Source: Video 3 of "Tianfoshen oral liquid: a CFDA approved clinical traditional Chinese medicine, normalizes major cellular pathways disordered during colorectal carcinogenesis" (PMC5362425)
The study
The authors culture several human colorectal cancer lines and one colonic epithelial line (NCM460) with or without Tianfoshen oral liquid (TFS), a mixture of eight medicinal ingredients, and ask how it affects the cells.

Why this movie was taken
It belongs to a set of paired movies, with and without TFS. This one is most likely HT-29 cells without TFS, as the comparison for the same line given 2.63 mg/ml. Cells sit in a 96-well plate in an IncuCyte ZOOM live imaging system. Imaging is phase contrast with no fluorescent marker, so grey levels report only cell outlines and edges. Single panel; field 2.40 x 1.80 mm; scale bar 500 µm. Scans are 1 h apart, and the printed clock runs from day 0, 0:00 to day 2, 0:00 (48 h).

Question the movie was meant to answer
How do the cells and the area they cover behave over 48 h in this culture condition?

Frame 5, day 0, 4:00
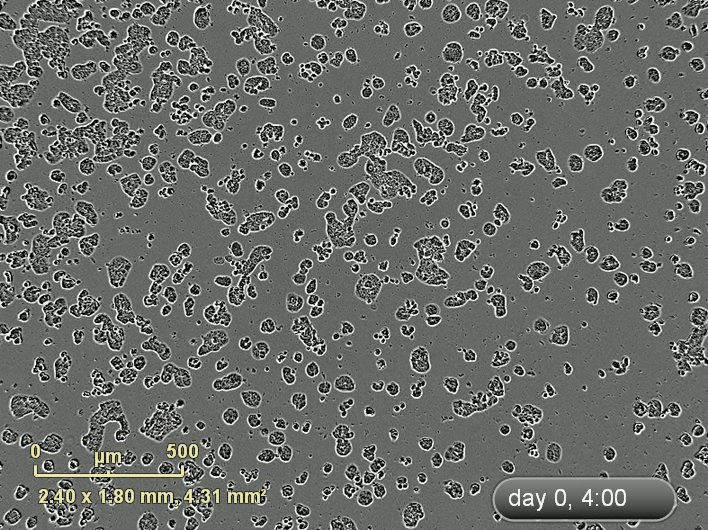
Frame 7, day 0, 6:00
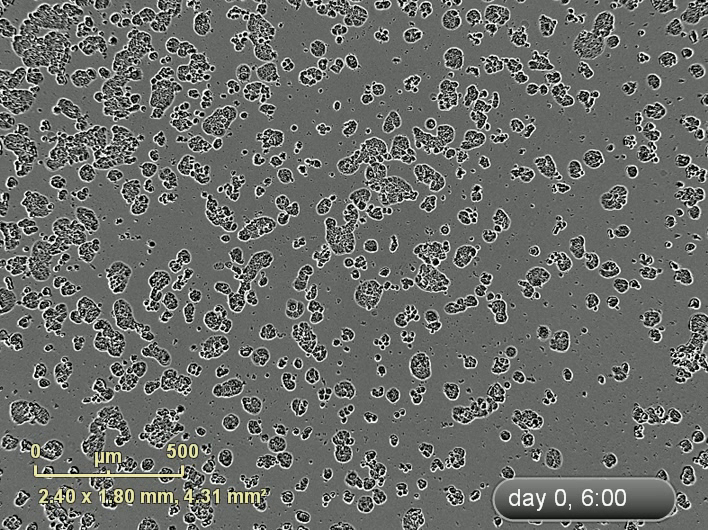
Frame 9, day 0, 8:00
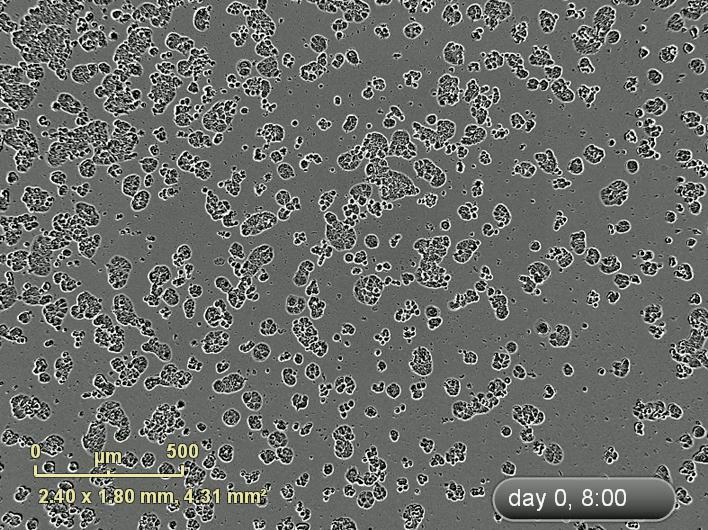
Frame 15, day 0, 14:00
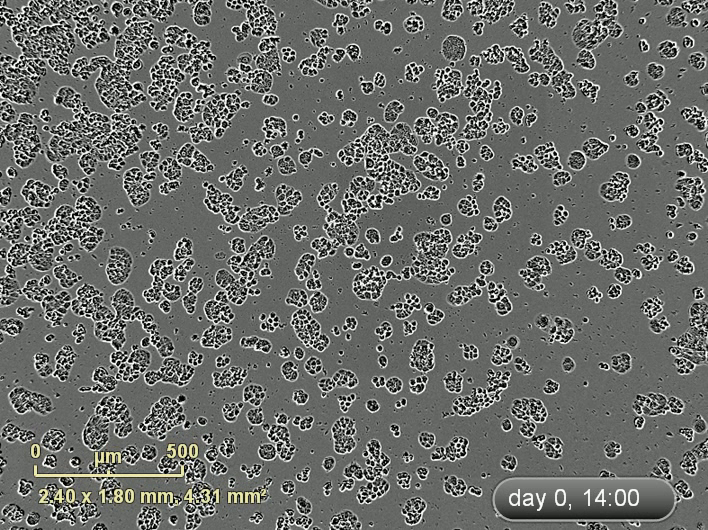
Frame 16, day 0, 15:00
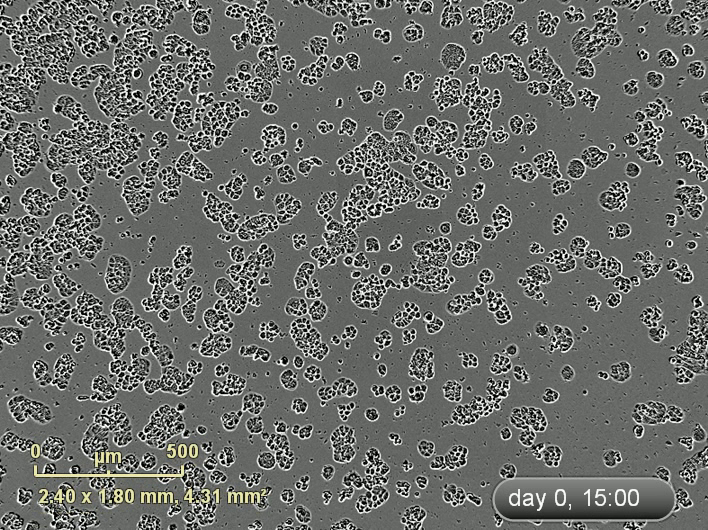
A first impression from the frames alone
Cover grows in a near-straight line, and cell gain slows on day two while a third of the plastic is still bare. My measured cover goes from about 26% at 4:00 to 46% at day 1, 0:00, 56% at day 1, 10:00 and 67% at day 2, 0:00, close to a constant gain per hour. Outlined cells roughly doubled in the first 24 h but rose only about 1.35-fold in the second. Exponential division with no loss would have added more on day two. Possible causes are edge-limited proliferation (interior cells stop cycling), medium depletion, or cells stacking so that projected area and outlines undercount them. This matters because a treated well could differ in geometry or stacking rather than in cycle time. The trend is measured; the cause is inferred.

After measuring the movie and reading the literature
Cell cover grows steadily as islands merge
In one field of probably untreated HT-29 cells, islands covered the dish at a nearly constant hourly gain until 36 hours and then more slowly; outward creep at one speed plus merging would give the same curve, but cell division was not measured.

The test that would settle the cause, mapping dividing cells inside islands, cannot be run: there is no nuclear marker, and outlines do not give a sound cell count. What follows is about covered area in one field, most likely untreated HT-29.

The cover claim holds. By a mask that follows islands well, cover rises from 35% at 4 h to 54% at 24 h and 73% at 48 h. Hourly gain is 0.94, 0.95 and 0.91 points to 36 h, then 0.71; pure exponential growth fits poorly. The shape survives six mask settings. Duplicate and missing scans do not matter.

The cell-count claim is weaker. Automatic blob counts give about 1.8-fold and then 1.3-fold, but depend on filter scale and follow covered area. Early islands hide their inner cells. This is not separate evidence that division slowed.

Measurements against edge-limited growth come first. Isolated islands did not keep a constant edge speed: medians were 0.33-0.52 um/h up to 24 h and 0.23-0.39 later, with few islands left. The expected faster relative growth of small islands appeared in only one of seven windows. None of three other usable control movies kept a strictly constant edge speed: NCM460 came close, SW480 sped up, LS174T wandered. A plain logistic curve fits as well.

In favour, gain per unit of free edge over the whole field stays at 0.54-0.61 um/h after 4 h although total edge falls by 30%. Widening the real 4 h islands at one speed, fitted on 8-20 h, predicted 73.1% cover at 48 h; 72.7% was seen. Exponential islands with overlap discarded predicted 79.3%. So steady advance with merging is sufficient for the field's cover, but not shown to be its cause. Edge division, pushing from inside, migration and flattening could all move an edge. Stacking and medium depletion are not excluded.

Lower relative growth at 36-48 h than at 12-24 h recurs in four of four other movies with a usable curve, one of them treated.

The paper plots only inhibition relative to control (Figure 1A) and does not discuss the control curve in the passages read; the supplement lists titles. Sub-exponential colony growth with constant boundary speed is established (PMC7174381), and local crowding laws have been fitted to confluence data (PMC13207371). The finding is real for area, unproven for cell number, and ordinary.

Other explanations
1. Exponential growth with overlap lost on collision and no other brake (about 20%): for, logit slope flat at 0.038-0.040/h from 4 to 36 h; against, the geometric version overshoots by 0.066 at 48 h.
2. Stacking or packing (about 40% as a contributor): for, some interiors blur and crowd by 48 h; against, several small islands flatten with larger-looking cells; no depth data.
3. Medium depletion or global slowdown (about 25% as a contributor): for, pooled isolated-island rates fall from 0.023-0.030/h on day 1 to 0.012-0.028/h on day 2, with slower edges; against, noisy (closing 2: 0.016, 0.025, 0.012; n = 18, 12, 6), islands still free late are selected slow growers (inference), and field edge speed ends at its 4-12 h value. Medium was renewed at the start.
4. Segmentation, halo or focus artefact as the whole effect (about 5%): shape is the same in six settings; halo loss on merging may add to the late bend.
5. Counting artefact behind at least part of the two-fold then 1.35-fold cells (about 60%): inner cells unresolved early.

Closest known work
Nearest: PMC7174381 (opened), a contact-inhibition model, which also describes an MDCK experiment: colony area grows exponentially, then sub-exponentially with constant boundary speed. Same: sub-exponential area and steady edge speed. Differs: single colonies, not many merging probable HT-29 islands. Left as new: only this field's numbers.
PMC13207371 (opened): local contact inhibition yields radial, logistic and Gompertz growth; fitted to confluence of seven cell lines. Differs: does not use this geometry; HT-29 not seen in the passages read.
PMC4506581 (abstract only): IncuCyte ZOOM assays fitted with Fisher-Kolmogorov, motility separated from proliferation; an initially vacant area, not islands.
PMC4487325 (abstract only): confluence as a growth measure.

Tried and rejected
Local-variance mask: far too wide. Islands still isolated at 48 h: only 3 usable, no significant day-one to day-two change (p = 0.75; rates rose in 1 and fell in 2). LoG counting as a true cell count: scale dependent and tied to cover. Autocorrelation ring for cell spacing: no valid ring. Counting cells by eye in isolated islands: not reliable at 3.4 um per pixel, no counts used. DLD-1 mask: fails on flat cells. Searches for an HT-29 edge-growth paper gave no direct hit.

